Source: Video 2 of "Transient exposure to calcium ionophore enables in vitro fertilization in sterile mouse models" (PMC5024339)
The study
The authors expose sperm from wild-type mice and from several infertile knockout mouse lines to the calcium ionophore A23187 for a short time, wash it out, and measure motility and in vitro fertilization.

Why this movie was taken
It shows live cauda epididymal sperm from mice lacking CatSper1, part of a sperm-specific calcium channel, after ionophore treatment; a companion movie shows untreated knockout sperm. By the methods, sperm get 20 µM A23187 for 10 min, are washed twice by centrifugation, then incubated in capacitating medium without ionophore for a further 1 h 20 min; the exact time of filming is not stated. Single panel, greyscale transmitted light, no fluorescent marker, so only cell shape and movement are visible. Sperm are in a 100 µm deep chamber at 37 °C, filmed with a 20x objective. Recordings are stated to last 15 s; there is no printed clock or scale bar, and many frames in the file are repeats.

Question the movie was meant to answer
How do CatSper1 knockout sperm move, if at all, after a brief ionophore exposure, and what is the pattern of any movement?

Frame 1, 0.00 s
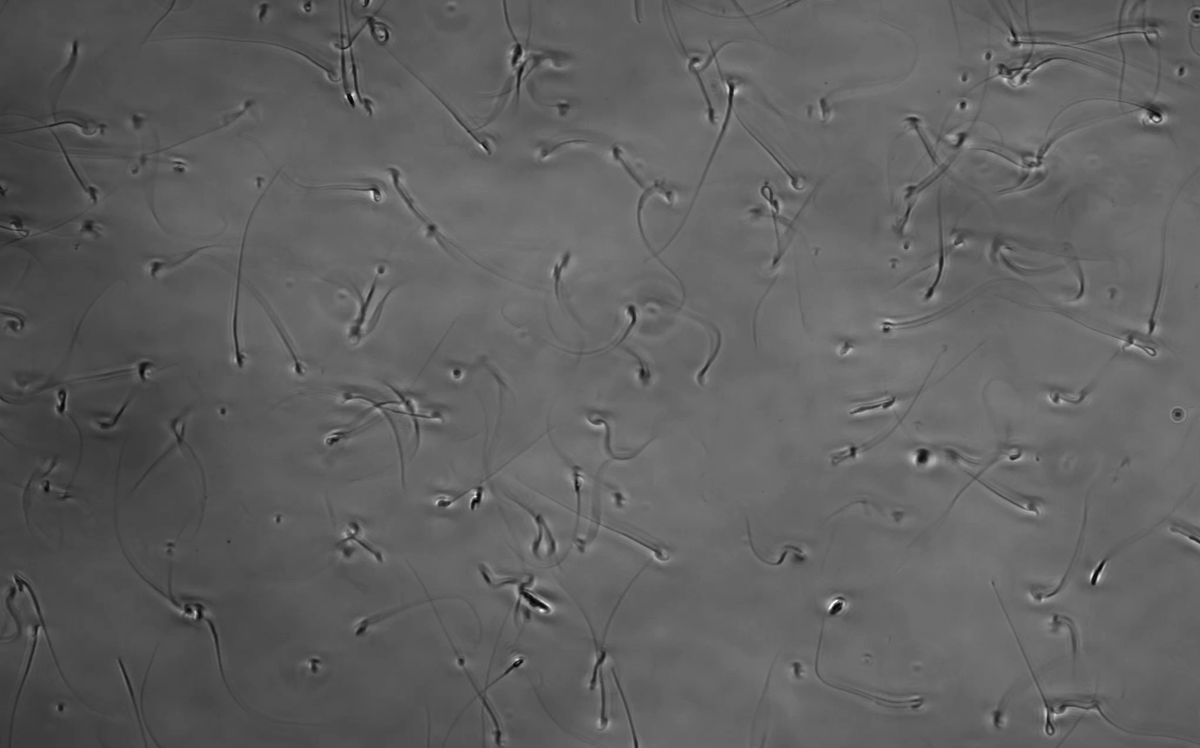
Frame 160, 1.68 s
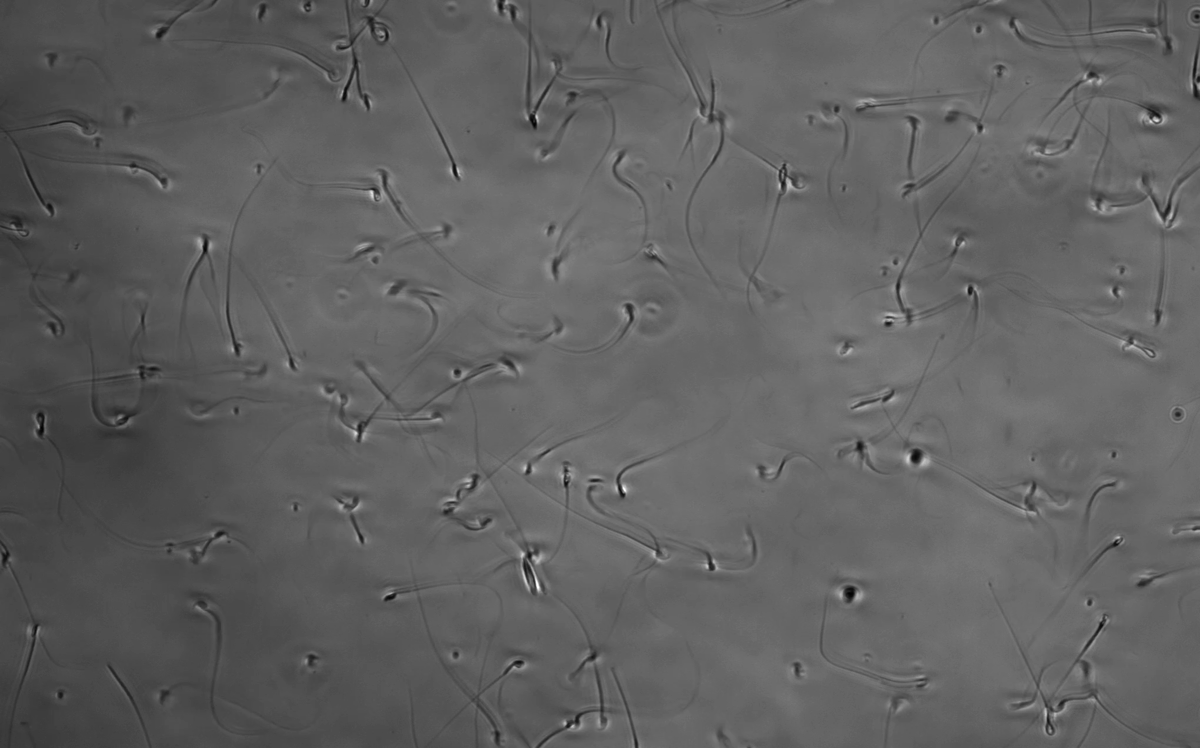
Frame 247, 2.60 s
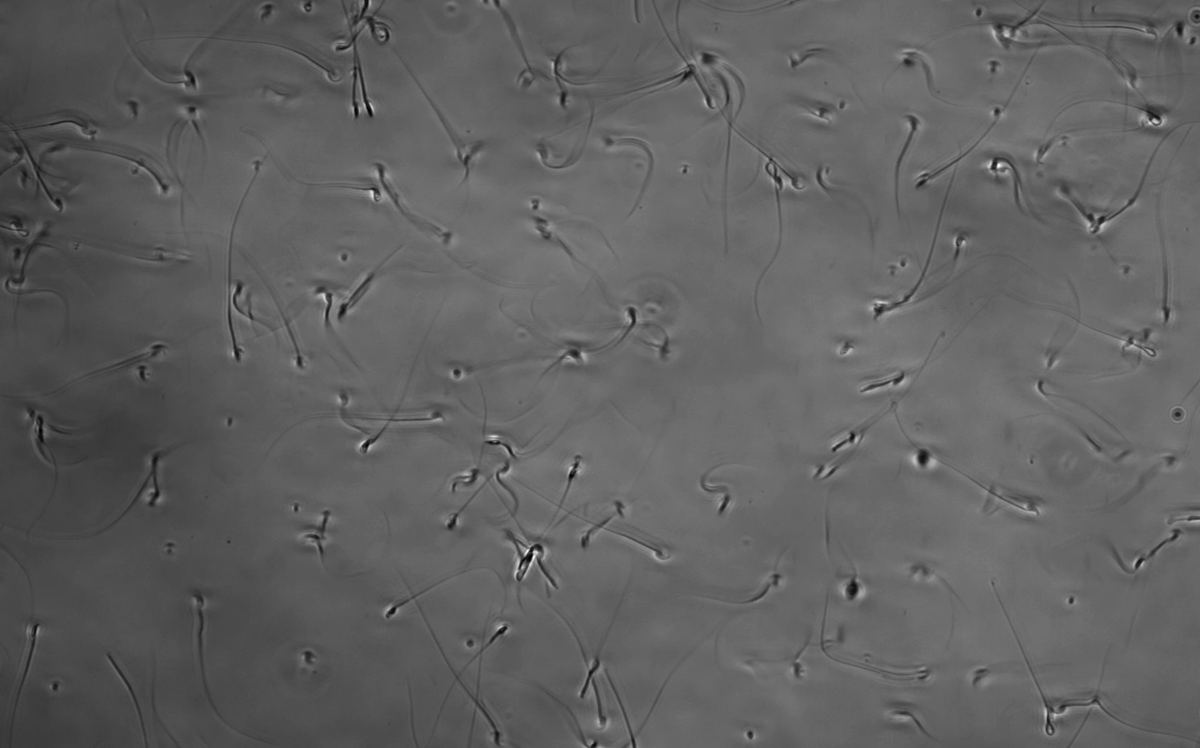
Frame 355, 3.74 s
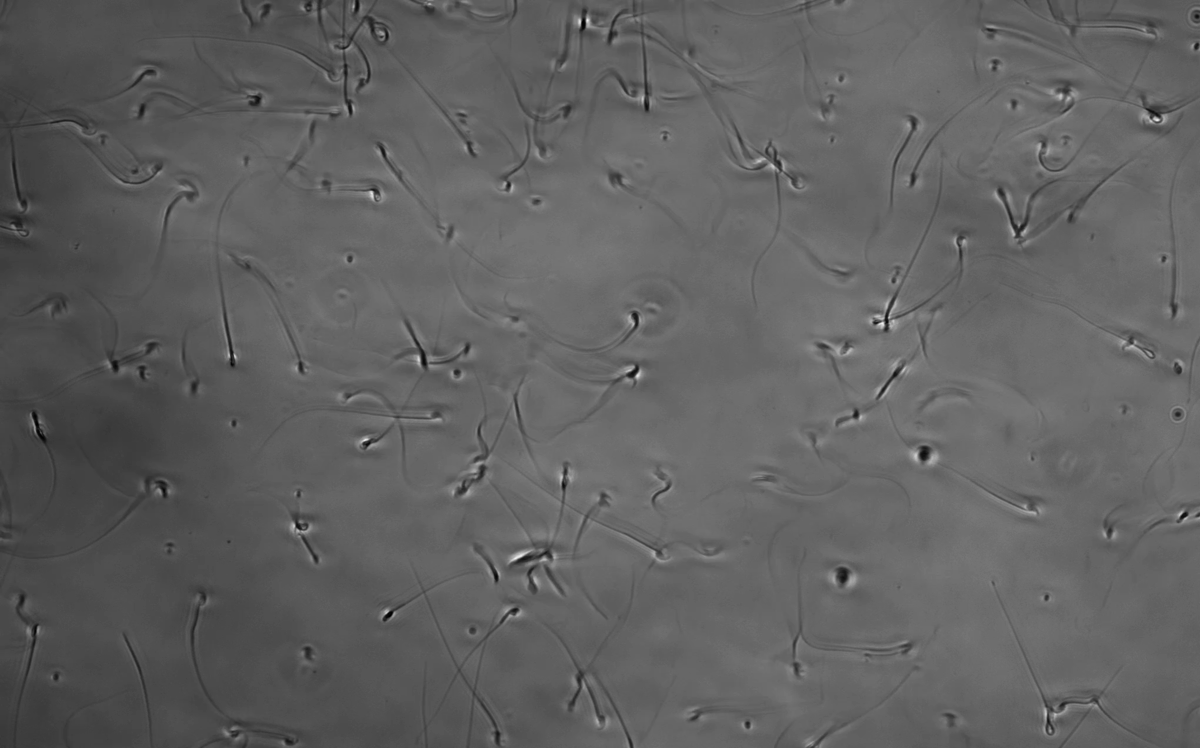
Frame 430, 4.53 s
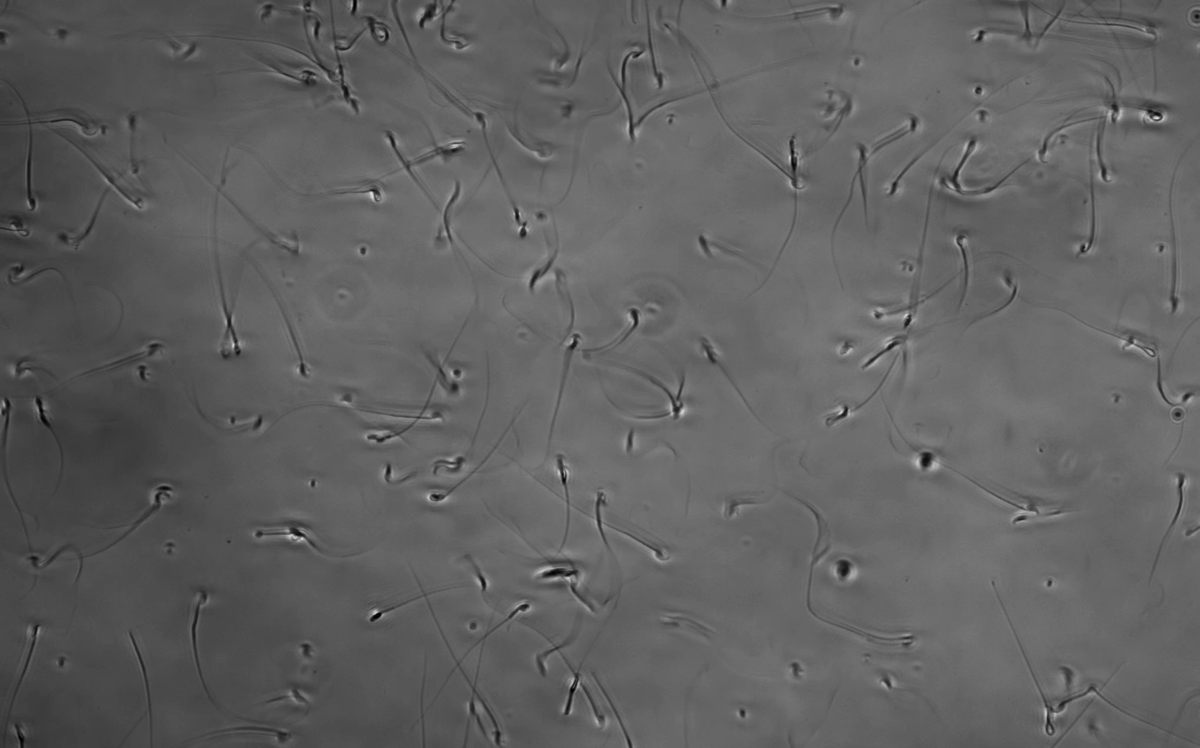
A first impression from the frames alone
CatSper1-null sperm beat with large, rebuilt bends long after a brief ionophore pulse was washed out. Seen: many cells make hooks, C and S shapes, straighten and bend again throughout the 15 s, with no visible decline. Background: the ionophore was applied for 10 min, washed out, and followed by a long incubation, and these cells have no functional CatSper channel. Inference: either calcium stays raised, or the pulse set a lasting downstream state, such as a PKA/phosphatase balance or an axonemal change, that no longer needs channel entry. The background does not say what holds this memory. Only one field per condition is available, and calcium was not measured.

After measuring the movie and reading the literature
Brief ionophore pulse leaves mutant sperm thrashing later
Mouse sperm lacking a key calcium channel include cells that swim vigorously with sharply bent tails in a recording made after a short calcium-ionophore treatment was washed out, which is the result the source paper itself reports and measures.

What this movie cannot test comes first. It gives 15 s at one unstated time after washout, without a calcium signal, so it cannot show persistence or its cause. I made no census of bending cells, and two automatic bend measures failed their visual check.

Sperm without CatSper1 normally cannot hyperactivate, the sharp-bending swim needed for fertilization. The first reader saw large, rebuilt bends after a washed-out ionophore pulse and asked what holds that state.

The motion is there. Most file frames are repeats; new images come about 11.6 times a second. Of four cells I followed by eye, two re-form hooks and S shapes. Two head-held cells instead keep a nearly fixed or slowly changing arc, including the obvious central one for about 8 s. So the observation holds for some cells only. The treated field changes 0.167 of pixels per camera step against 0.068 in the untreated field, falling only about 3% over the movie. That measures motion, not bending, in one field each. Treated fields also move more in the Slo3 and Adcy10 pairs, with unmatched timing, but bend tracing does not show the same in Slo3. Persistently dark pixels were not fewer in the treated CatSper1 field, 48% against 35%, though drift affects this.

The finding is what the movie was made to show. The text, Fig. 2A and Supplementary Table II report 0.3% hyperactive cells without and 12% with ionophore, at 1 h 20 min, n = 7. A DMSO aliquot was handled in parallel, which largely answers the worry about handling. On mechanism, the paper says high calcium stops sperm and hyperactivation follows its fall; sperm without the PMCA4 pump are not rescued; and fertilization rescue of normal sperm survives PKA block. These disfavour strongly raised calcium and weaken a PKA-dependent account. Neither was tested for hyperactivation in this mutant.

A narrower question remains. In ordinary hyperactivated sperm, blocking CatSper removes the asymmetric beat within 30-60 s (PMC2729922), yet pulsed cells with no CatSper are hyperactive more than an hour later by the paper's measurements. A self-sustaining axonemal or signalling state could explain this; so could a small calcium leak through retained ionophore.

Deciding between them needs flagellar calcium and high-speed waveforms in the same null cells before and up to an hour after the pulse, with removal of external calcium and extra albumin washing.

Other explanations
1) Retained or carried-over ionophore giving a modest calcium leak (~20% as sole cause). For: lipophilic; Carlson 2009 describes another ionophore, monensin, retained in sperm after perfusion. Against: two washes, medium with 4 mg/ml BSA. Not tested by movie or paper.
2) Centrifugation or washing alone (~3%). Against: a DMSO aliquot was handled in parallel and reached 0.3% hyperactive; that the controls were also spun is my reading of the Methods wording.
3) Field choice, density, depth or sticking (~5% as whole cause; probably contributes to the size of the motion difference). For: one field per condition; whole-field motion depends on how many cells swim, and the paper itself gives total motility 64% vs 47%. Against: CASA on at least 20 fields and 200 cells per experiment.
4) Repeated frames or aliasing (~2%). The two CatSper1 movies have nearly the same effective rate (2.72 vs 2.63 kept frames per image), so it cannot create the difference, but it bars beat-frequency claims.

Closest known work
PMC5024339 (source, opened): same result; nothing in the observation is left as new. 
PMC6848031 (opened, passages): A23187 pulse in CatSper1 KO sperm again gives fertilization, stronger with starvation and recovery; no mechanism of persistence in the passages read. 
PMC2729922 (opened, passages): in normal hyperactivated sperm, the CatSper blocker HC-056456 cut waveform asymmetry from ~1.4 to ~0.2 rad within 30-60 s (6 cells). Differs: no ionophore pulse. What is left is the unanswered question of why pulsed CatSper1-null sperm do not need that entry. 
PMC13627754 (opened, passages): boar sperm regain motility after 4-Br-A23187 in EGTA but not in 1 mM calcium; it cites Tateno 2013 (mouse) and Osycka-Salut 2024 (bovine) for hyperactive recovery after removal. 
Navarrete 2015 and Tateno 2013 were not found in searches and are known only as cited.

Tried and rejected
Two automatic tail-turn measures: rejected after the overlay, with results that partly went against the claim. Beat frequency: rejected, ~11.6 images per s. Decline within 15 s: ~3%. Not done: a blind count of bending cells in matched fields.

